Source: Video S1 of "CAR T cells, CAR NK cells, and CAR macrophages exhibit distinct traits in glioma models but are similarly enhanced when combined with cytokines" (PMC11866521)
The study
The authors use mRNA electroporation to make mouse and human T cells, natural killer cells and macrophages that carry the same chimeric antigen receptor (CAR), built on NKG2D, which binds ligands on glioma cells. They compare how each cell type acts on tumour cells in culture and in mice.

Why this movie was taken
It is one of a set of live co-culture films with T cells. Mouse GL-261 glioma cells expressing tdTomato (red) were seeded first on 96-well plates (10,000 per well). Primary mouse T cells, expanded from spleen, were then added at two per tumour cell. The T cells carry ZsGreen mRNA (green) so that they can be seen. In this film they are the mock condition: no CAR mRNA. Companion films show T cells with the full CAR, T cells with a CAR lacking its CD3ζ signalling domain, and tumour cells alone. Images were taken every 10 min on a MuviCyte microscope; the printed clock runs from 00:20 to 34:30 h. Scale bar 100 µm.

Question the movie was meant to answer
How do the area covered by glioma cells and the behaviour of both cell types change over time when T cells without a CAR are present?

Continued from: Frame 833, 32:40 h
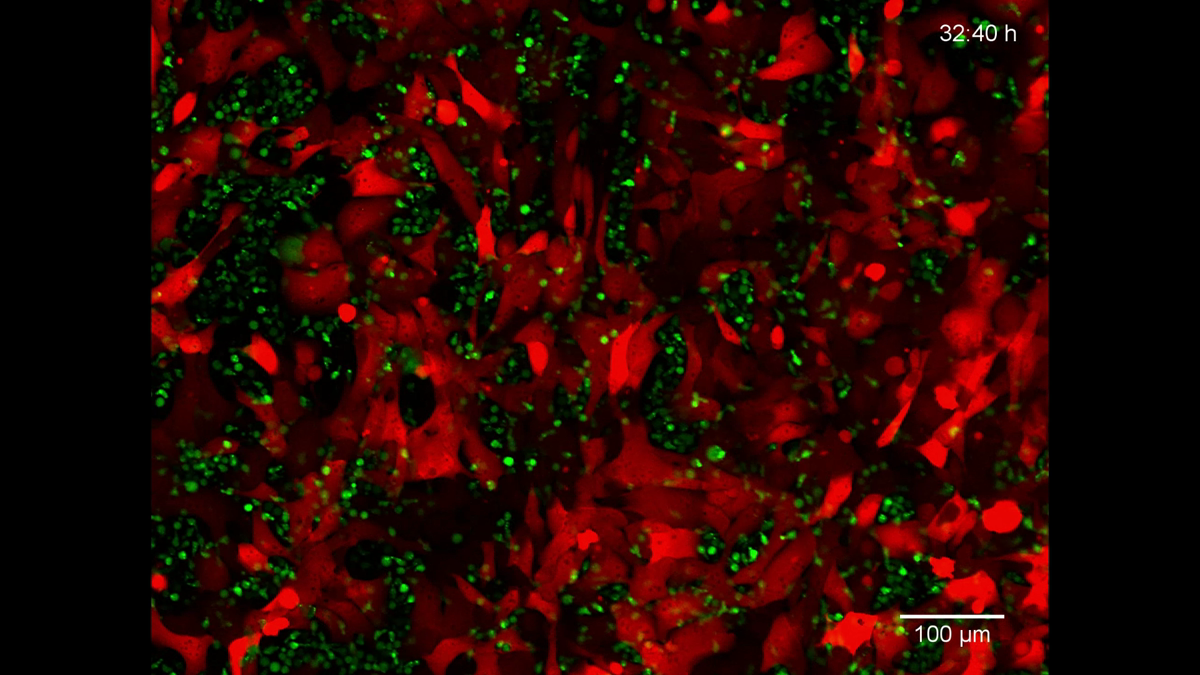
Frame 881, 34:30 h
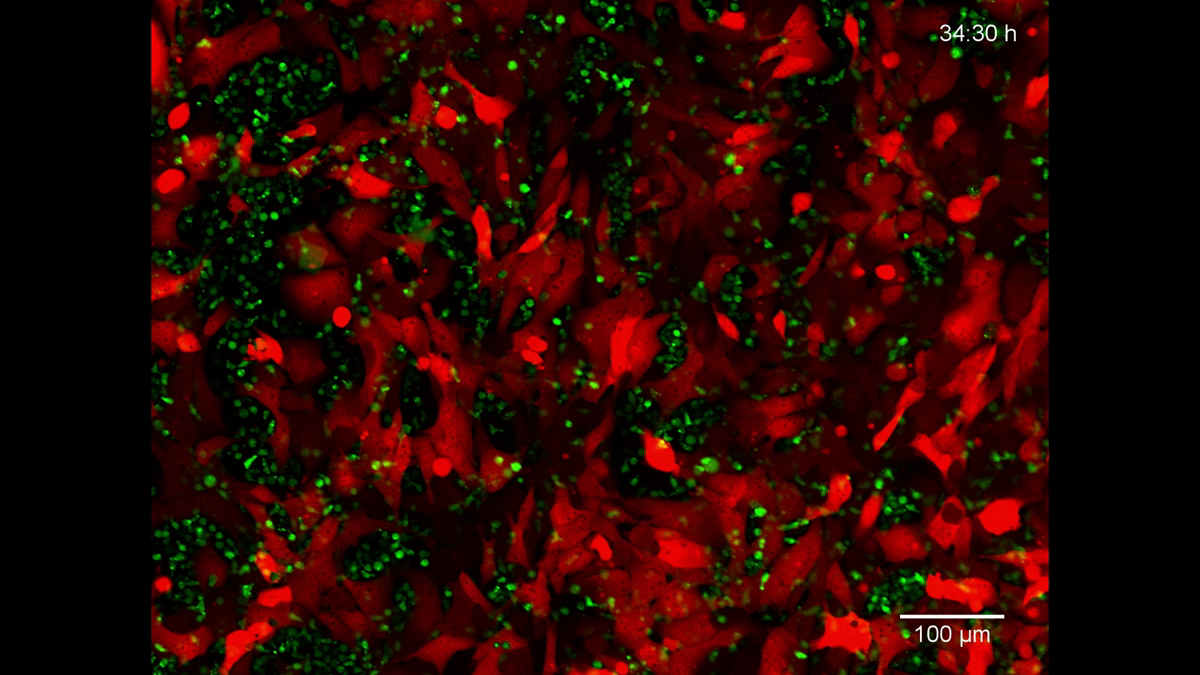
The glioma cells end the film as a nearly confluent, still contractile layer covering roughly four-fifths of the field, with no T-cell-linked lysis. Below the oval T-cell pocket, a broad, flat cell contracts between 33:40 and 33:50 h into a bright, intact block, exposing a gap almost free of T cells. T cells enter by 34:30 h and one touches the block, so mass T-cell entry follows the retraction. Failing adhesion under actomyosin tension explains this best; mitotic rounding is possible, but the film stops too soon.

Left of centre, a column-shaped cell rounds by 33:30 h, is lobed at 33:50 h and ends as two closely apposed bodies, a probable division beside T cells.

One diffuse ZsGreen-bearing cell passes through the gap I flagged and leaves; the gap persists and fills with T cells, so causation remains unproven.

Over 34 h, mock T cells stayed ZsGreen-positive while glioma coverage rose about threefold. In the companion tumour-only film, seeded more sparsely, coverage also rises about threefold, so the mock T cells impose no large growth restraint. Rare killing or modest slowing is not excluded.

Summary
GL-261 cells adhere, spread, pull on one another and proliferate, while mock T cells crawl among them without a CAR to turn contact into killing. At 00:20 h, separate glioma patches leave much free substrate. Visible T cells rise about 1.5-fold by 02:50 h, close to the number a two-to-one dose should give after settling in a standard well. They rise a further two- to two-and-a-half-fold by about 25 h, so T-cell division is likely, although drift into view could contribute. By 11:20 h glioma cells form a branching network, and from about 16:20 h their sheets surround rounded, T-cell-filled pockets. Junctions break and cells recoil, as around 14:00, 15:10, 18:30 and 23:10 h, but most cells I could follow stay intact and many respread, which fits actomyosin tension overcoming adhesion. Round cells become two bodies throughout, notably at 06:10, 10:30, 17:00–17:40, 18:40–19:10, 21:40, 26:20 and 28:40 h, and several pairs then respread as daughters should. Fragments from 03:30 h and around 17:40 h suggest rare death without a clear T-cell cause. By 34:30 h the glioma layer is nearly confluent and T cells are mostly confined to the shrinking spaces left.

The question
Glioma-covered area rises about threefold despite continuous T-cell presence: roughly 26% of the field at 00:20 h, 38% at 11:20 h, 49% at 17:40 h, 65% at 25:30 h and 77% at the end. The values depend on the brightness cutoff, but the steady rise does not. Early spreading contributes alongside proliferation. The same measure rises about threefold in the tumour-only film (12 to 34%) and with T cells carrying the CAR lacking CD3ζ (17 to 50%), whereas with full-CAR T cells glioma cover falls from about 10% to 2% by 17:40 h. Glioma cells alternate between spreading, retraction, rounding and division. T cells first crawl and scan across open substrate, then collect in pockets; contacts usually end with the glioma cell intact, and I saw no convincing T-cell-linked lysis. The movie answers clearly for coverage and visible behaviour. Starting densities differ and each condition is one field, so rare killing or modest slowing cannot be excluded.

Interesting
1. T cells sit in smooth-edged pockets from about 16:20 h. Similar rounded openings appear between glioma cells in the tumour-only film, so glioma geometry and tension can make such edges without T cells. Whether packed T cells keep pockets open or slow their closure is uncertain. Test: block LFA-1, vary T-cell number, or substitute inert beads, and measure pocket closure.

2. T cells look rounder, dimmer and more punctate at 25:30 and 34:30 h than at 11:20 h; their typical ZsGreen peak at the end is about 60% of its starting value. Dilution by division fits the rising T-cell number, but mRNA and protein decay, confinement, cytokine loss or declining viability could contribute. I am confident of the dimming, unsure of its cause. Test: track T cells with a division dye and a death dye, with and without IL-2 or glioma cells.

3. Glioma cells repeatedly round, even bead, then respread or divide, and bead-like clusters also occur in the tumour-only film, so rounding or brief area loss is a poor sign of killing. I am fairly confident of this reversibility; contractility as its driver is a guess. Test: combine a caspase-3/7 reporter and nuclear label with mild myosin II inhibition.

